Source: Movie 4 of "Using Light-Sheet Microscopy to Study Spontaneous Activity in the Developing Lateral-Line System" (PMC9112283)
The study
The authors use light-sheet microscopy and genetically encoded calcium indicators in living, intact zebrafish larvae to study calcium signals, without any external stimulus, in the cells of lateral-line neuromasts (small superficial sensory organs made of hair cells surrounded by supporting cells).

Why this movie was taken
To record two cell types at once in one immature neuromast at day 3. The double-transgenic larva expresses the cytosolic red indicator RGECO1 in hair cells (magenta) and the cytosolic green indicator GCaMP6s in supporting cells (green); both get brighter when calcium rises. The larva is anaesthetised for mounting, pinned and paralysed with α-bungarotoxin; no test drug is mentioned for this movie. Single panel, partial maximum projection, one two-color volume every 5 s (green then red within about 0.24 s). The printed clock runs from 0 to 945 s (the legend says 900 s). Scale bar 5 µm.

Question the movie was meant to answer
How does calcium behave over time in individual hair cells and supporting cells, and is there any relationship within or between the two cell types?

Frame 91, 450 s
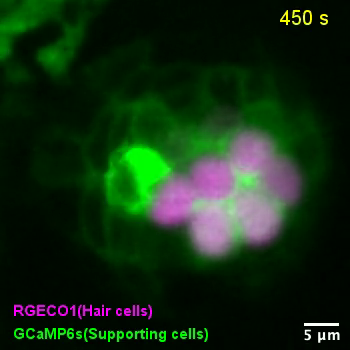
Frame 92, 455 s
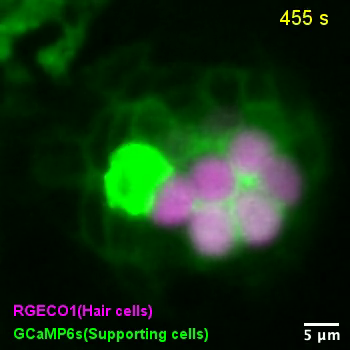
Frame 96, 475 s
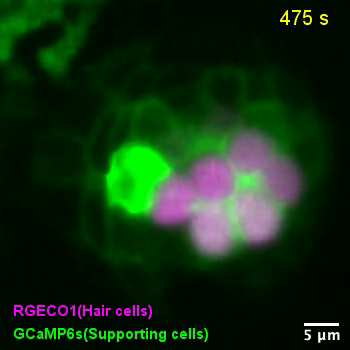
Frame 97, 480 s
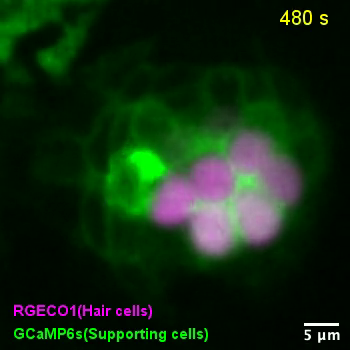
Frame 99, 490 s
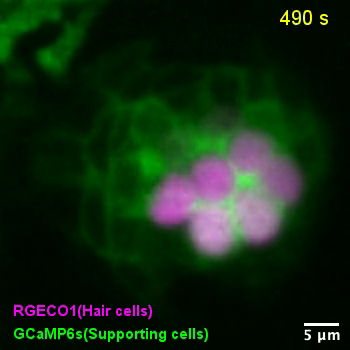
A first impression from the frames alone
The largest event may be two supporting cells recruited in sequence, the only candidate here for cell-to-cell spread. At 450 s the wedge saturates while the ring around the presumed nucleus is only moderately raised. By 455 s the ring saturates too. At 480 s the ring has dropped while the wedge is still saturated, and the wedge is last to recover (485-490 s). The wedge therefore leads and outlasts the ring. The same boundary is visible at rest: a brighter patch sits beside the dark-centred ring before the event (about 240-445 s) and long after it (590-945 s). That persistent border suggests two cells or two compartments rather than a clipping effect. If they are two cells, calcium or IP3 passed to one neighbour with a delay of up to about 5 s and no further. If it is one cell, its cytoplasm holds a large calcium difference for 10 s or more, which also needs explaining. Thicker cytoplasm in the wedge combined with display saturation is the main ordinary explanation.

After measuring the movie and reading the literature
Calcium flash starts on one side first
In one large calcium flash in a fish sense organ, the bright part next to a hair cell lit up ahead of the ring beside it, most simply because one supporting cell lights up from one end, although two coupled cells cannot be ruled out.

What cannot be settled comes first. Whether the wedge and the ring are one supporting cell or two needs single planes and membrane or nuclear markers, which the movie lacks. The one shape test available, an abrupt border against a graded lead, is neutral: a blurred step and a gradient fit equally well (RMSE 17.9 and 17.8, against 21.6 for no lead).

The finding rests on one event in one place. Beside the outermost hair cell a wedge saturates at 450 s, the ring around a dark centre saturates by 455 s, and the wedge is last to look bright.

The late half is mostly a display effect. At 485 s nothing is clipped. From there to 490 s the wedge falls to 0.36 and the ring to 0.31-0.33, so the wedge is at most slightly slower. A single pattern taken at 485 s and scaled on the ring predicts the clipped area at 480 s (431 pixels against 400), though it over-predicts at 455-475 s.

The early half is probably real but modest. Rise relative to decay is 3.30 near the wedge and 2.24-2.66 elsewhere, and light outside the footprint is skewed to the wedge side. The same pattern under-predicts the clipped area at 450 s (617 against 793). Against this, the overall spread of ratios (1.61-1.83) is only a little wider than in control events (1.45-1.57), and the far rim does not come last.

The most economical reading, about 65%, is one cell lighting up from its thick side. The paper shows this for a representative cell, with the apex about 300 ms ahead of the base, and the 242 ms volume pair every 5 s could catch such a moment. The shared decay and single nucleus-like centre agree. That the wedge is the apex, and that calcium spreads by any given mechanism, are untested here.

Two coupled cells remain possible, about 25%. Resting fluctuations link wedge and ring only weakly. In Video3 one similar pair has the wedge first in 8 of 19 peaks, a tie in 10, the ring first in 1; the ring exceeds twice control in 17 but is strong in only 3. The paper itself reports coupled neighbours, reduced by a gap-junction blocker, and plots a shared mid-record peak in SC4, SC5 and SC6 of this neuromast, so that reading would not be new either. In the projection the SC4 position does not clearly rise.

Verdict: the order at onset is supported in 1 of 1 event, the longer wedge signal is mainly clipping, the cell count cannot be told, and both candidate explanations are already in the source paper.

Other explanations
(a) Two coupled supporting cells, ring recruited within 5 s, about 25%. For: a blurred step fits as well as a gradient; persistent border; weak resting correlation; weak ring in many Video3 peaks; the paper reports neighbour coupling reduced by FFA. Against: near-equal decay, one nucleus-like centre; in Video3 17 of 19 wedge peaks have a ring signal above twice control and only 1 of 17 ring peaks lacks a wedge peak, though bleed contributes.
(b) Thickness plus clipping with no real lead, about 8%. For: explains the late phase and control events show spreads nearly as wide. Against: regional ratios and outside light are skewed toward the wedge at 450 s.
(c) One cell holding a calcium difference for 10 s or more, about 2%. From 480 s ratios are near uniform; at 455-475 s the wedge is clipped and cannot be measured.
(d) Drift, splice or focus change, under 1%.

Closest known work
Nearest: PMC9112283 (source, opened): same organ, age and indicator; reports both apex-first spread within a supporting cell (Supp Fig 4, one representative event) and coupled neighbours. What is left as new: only that this particular event shows a wedge lead; no new kind of behaviour.
PMC8455828 (opened at passages): neonatal mouse support cells; apex-to-base spread in a cell at about 25 um/s and, between inner border cells, about 2 um/s over about 3 cells; none between adjacent vestibular support cells. Different species and tissue.
PMC7612129 (opened at passages): zebrafish neuromast development; no supporting-cell calcium spread in the passages read.
Abstracts or openings only: PMC7015667, PMC6312409.

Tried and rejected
A check's resting-correlation map matched the footprint because a temporal filter leaked the huge event into nearby frames; redone without the event it is weak. 'Smooth lead with no step' failed: step and gradient fit equally. A check's control comparison mixed clipped pixels; the unclipped version narrows the contrast. The Video3 wedge-ring correlation of 0.83 is not used as proof of one cell because a nearby control gives 0.78. The match to about a twofold lead in Supp Fig 4, read by eye, is dropped as too approximate.

